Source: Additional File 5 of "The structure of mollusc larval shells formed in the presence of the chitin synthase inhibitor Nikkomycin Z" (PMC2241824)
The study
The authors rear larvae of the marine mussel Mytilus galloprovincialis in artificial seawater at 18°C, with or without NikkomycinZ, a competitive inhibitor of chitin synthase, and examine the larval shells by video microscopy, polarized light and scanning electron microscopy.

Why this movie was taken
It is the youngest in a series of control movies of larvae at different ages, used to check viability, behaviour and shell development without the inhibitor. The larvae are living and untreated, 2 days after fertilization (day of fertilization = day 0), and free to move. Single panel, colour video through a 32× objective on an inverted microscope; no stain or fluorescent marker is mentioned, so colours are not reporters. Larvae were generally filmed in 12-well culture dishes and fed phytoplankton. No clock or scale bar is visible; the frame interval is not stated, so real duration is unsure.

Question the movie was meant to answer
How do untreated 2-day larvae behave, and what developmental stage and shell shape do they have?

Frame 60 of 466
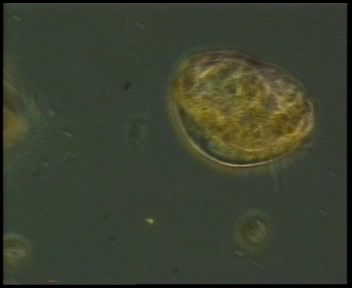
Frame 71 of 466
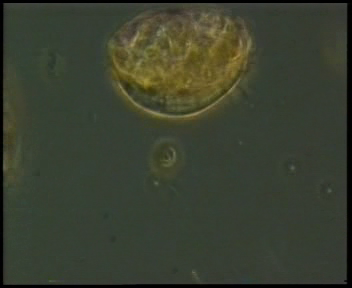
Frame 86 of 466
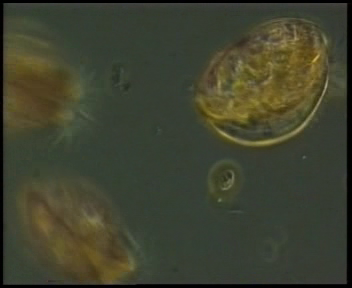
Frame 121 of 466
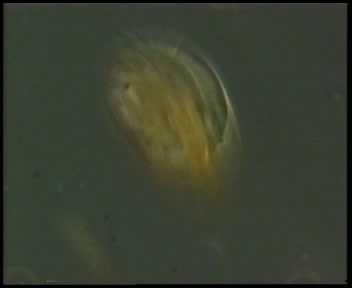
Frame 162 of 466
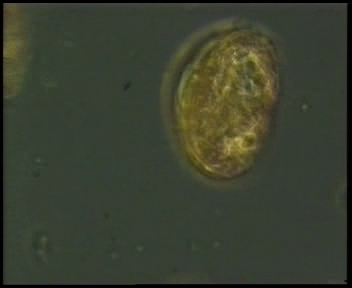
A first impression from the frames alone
Three different veligers turn the same way, with the ciliated end swinging toward the hinge side. Seen: each followed larva rotates with its ciliated end going toward the hinge side, and all in the same sense in the view. The only clear exception is a short reversal near 226-234. All three also present the same face. Inference: thrust from a one-sided velar fringe could fix the sense relative to the hinge. A left-right bias in ciliary beat, or contact of one valve with the dish floor, would give the same result. The shared face could itself reflect a bias in how larvae settle on a valve. The background describes no handedness. The sample is only three larvae.

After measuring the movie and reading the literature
Young mussel larvae mostly pivot toward their hinge
All four two-day mussel larvae that could be followed in this film ended up turning with the ciliated end leading toward the hinge, but all four show the same side to the camera, so the film cannot tell whether one-sided thrust or a left-right bias sets the direction.

The test that would decide the cause, many larvae on each valve filmed on and off the floor, cannot be run on these movies. What follows is a confirmed turn with an open cause.

Each of the three day-2 veligers named by the first reader turns counter-clockwise on screen, with its ciliated end moving toward the hinge. A fourth, frames 1-38, does so after a small opposite swing, making 4 of 4. Outline tracking gives about +300 degrees for the first (after a half-turn correction by eye), +222 for the second and +120 for the third. Texture registration, checked on a synthetic rotation, agrees in sense: +54, +104 and +128 degrees over usable stretches. The second larva reverses by about 31 degrees near frames 221-233 by outline; texture did not resolve that. The third turns while algae beside it stay within about a pixel over frames 380-439. It also rolls edge-on, so its turn is not purely flat.

What sets the sense is unsettled. All four show the same face, scored by eye, so a hinge-and-velum rule predicts just what a left-right bias predicts. I looked for the other face in five further movies. In the 8-day control, a usual-face larva turns counter-clockwise (+38 degrees) and one opposite-face larva turns clockwise (-26 degrees), again velum toward hinge. Off-centre velar thrust would do that, but this is one larva, touched by a neighbour. A second opposite-face larva hardly turns (+11 degrees in 100 frames).

Results against a general rule: in the 5-day control one larva turns counter-clockwise, then clockwise by about 109 degrees, starting at contact with a neighbour and continuing afterwards. A free swimmer there turns clockwise by eye and may show the usual face. One larva in each of the two treated movies and the 12-day control turns counter-clockwise, two of the three noisily; only one has a readable face.

My best account, a little under even odds, is ordinary pivoting: an off-centre ciliary fringe turning a larva that lies on one valve. Floor contact, neighbours and a ciliary bias remain possible. Flow and beat were not measured, and image orientation is unknown, so I do not name the valve.

The source paper does not report turning in the passages searched, Figures 1 and 4, or Additional File 11. The nearest paper opened concerns snail veligers. Helical swimming by bivalve veligers is recalled, not checked. What is new is only a small tally, and I score it low.

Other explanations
1. A left-right bias in ciliary beat or metachronal direction, giving one screen sense. Likelihood about 0.2. For: all 6 usual-face larvae turn CCW, and S12 and S8 do too. Against: the S7 opposite-face larva and the two S6 cases turn CW. Not excluded, because face and sense are confounded.
2. Contact of one valve with the dish floor sets the pivot. Likelihood about 0.15. For: several followed larvae are in focus together with settled algae. Against: L3 rolls edge-on during its turn. Cannot be separated here from the main explanation without filming off the floor.
3. Passive turning by collisions or wakes of neighbours. Likelihood about 0.1. For: the S6 change to CW begins as another larva touches it (frames 94-138), and the S7 mirror case is also in contact. Against: L3 has no neighbour touching it and its algae stay still; the S6 turn continues after contact ends.
4. Chance and choice of larvae. Likelihood about 0.1 for the shared sense. Four agreeing has chance 1 in 8 and six agreeing 1 in 32, before allowing for the operator and me choosing larvae that could be followed.
5. Stage or camera rotation: not supported, since algae and fixed optical specks do not rotate with the larva.

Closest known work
PMC3867405 (opened by keyword): swimming speed, velar arrangement and ciliary beat in Crepidula fornicata veligers by microvideography. Same: veliger swimming and changes of velum position. Differs: a gastropod, and none of the returned passages reports turning sense. What is left as new is only a small tally of turning sense against visible face in mussel veligers.
PMC8187229 (abstract only, not opened): simulated multi-ciliated swimmers in which the metachronal wave affects motion and helical paths. Same: a possible route to a fixed rotation sense. Differs: theory on a sphere.
From memory, unverified here: bivalve veligers swim in helices, and molluscan velar cilia have a handed metachronal wave. Six searches returned no paper scoring turning sense against valve face in bivalve larvae; this covers open-access titles and abstracts only, and the older classic literature was out of reach.

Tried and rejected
Outline unwrapping for L1 across 119-167 lost a half turn, corrected by eye. A first texture-registration run returned nothing and was replaced by a faster one checked on a synthetic rotation. Calling the S6 reversal wholly collision-driven was rejected because it continues after separation. Calling the sense universal was rejected because of S6. Face could not be scored for S12, S8 and the tracked S6 larva because the velum is not clear enough.

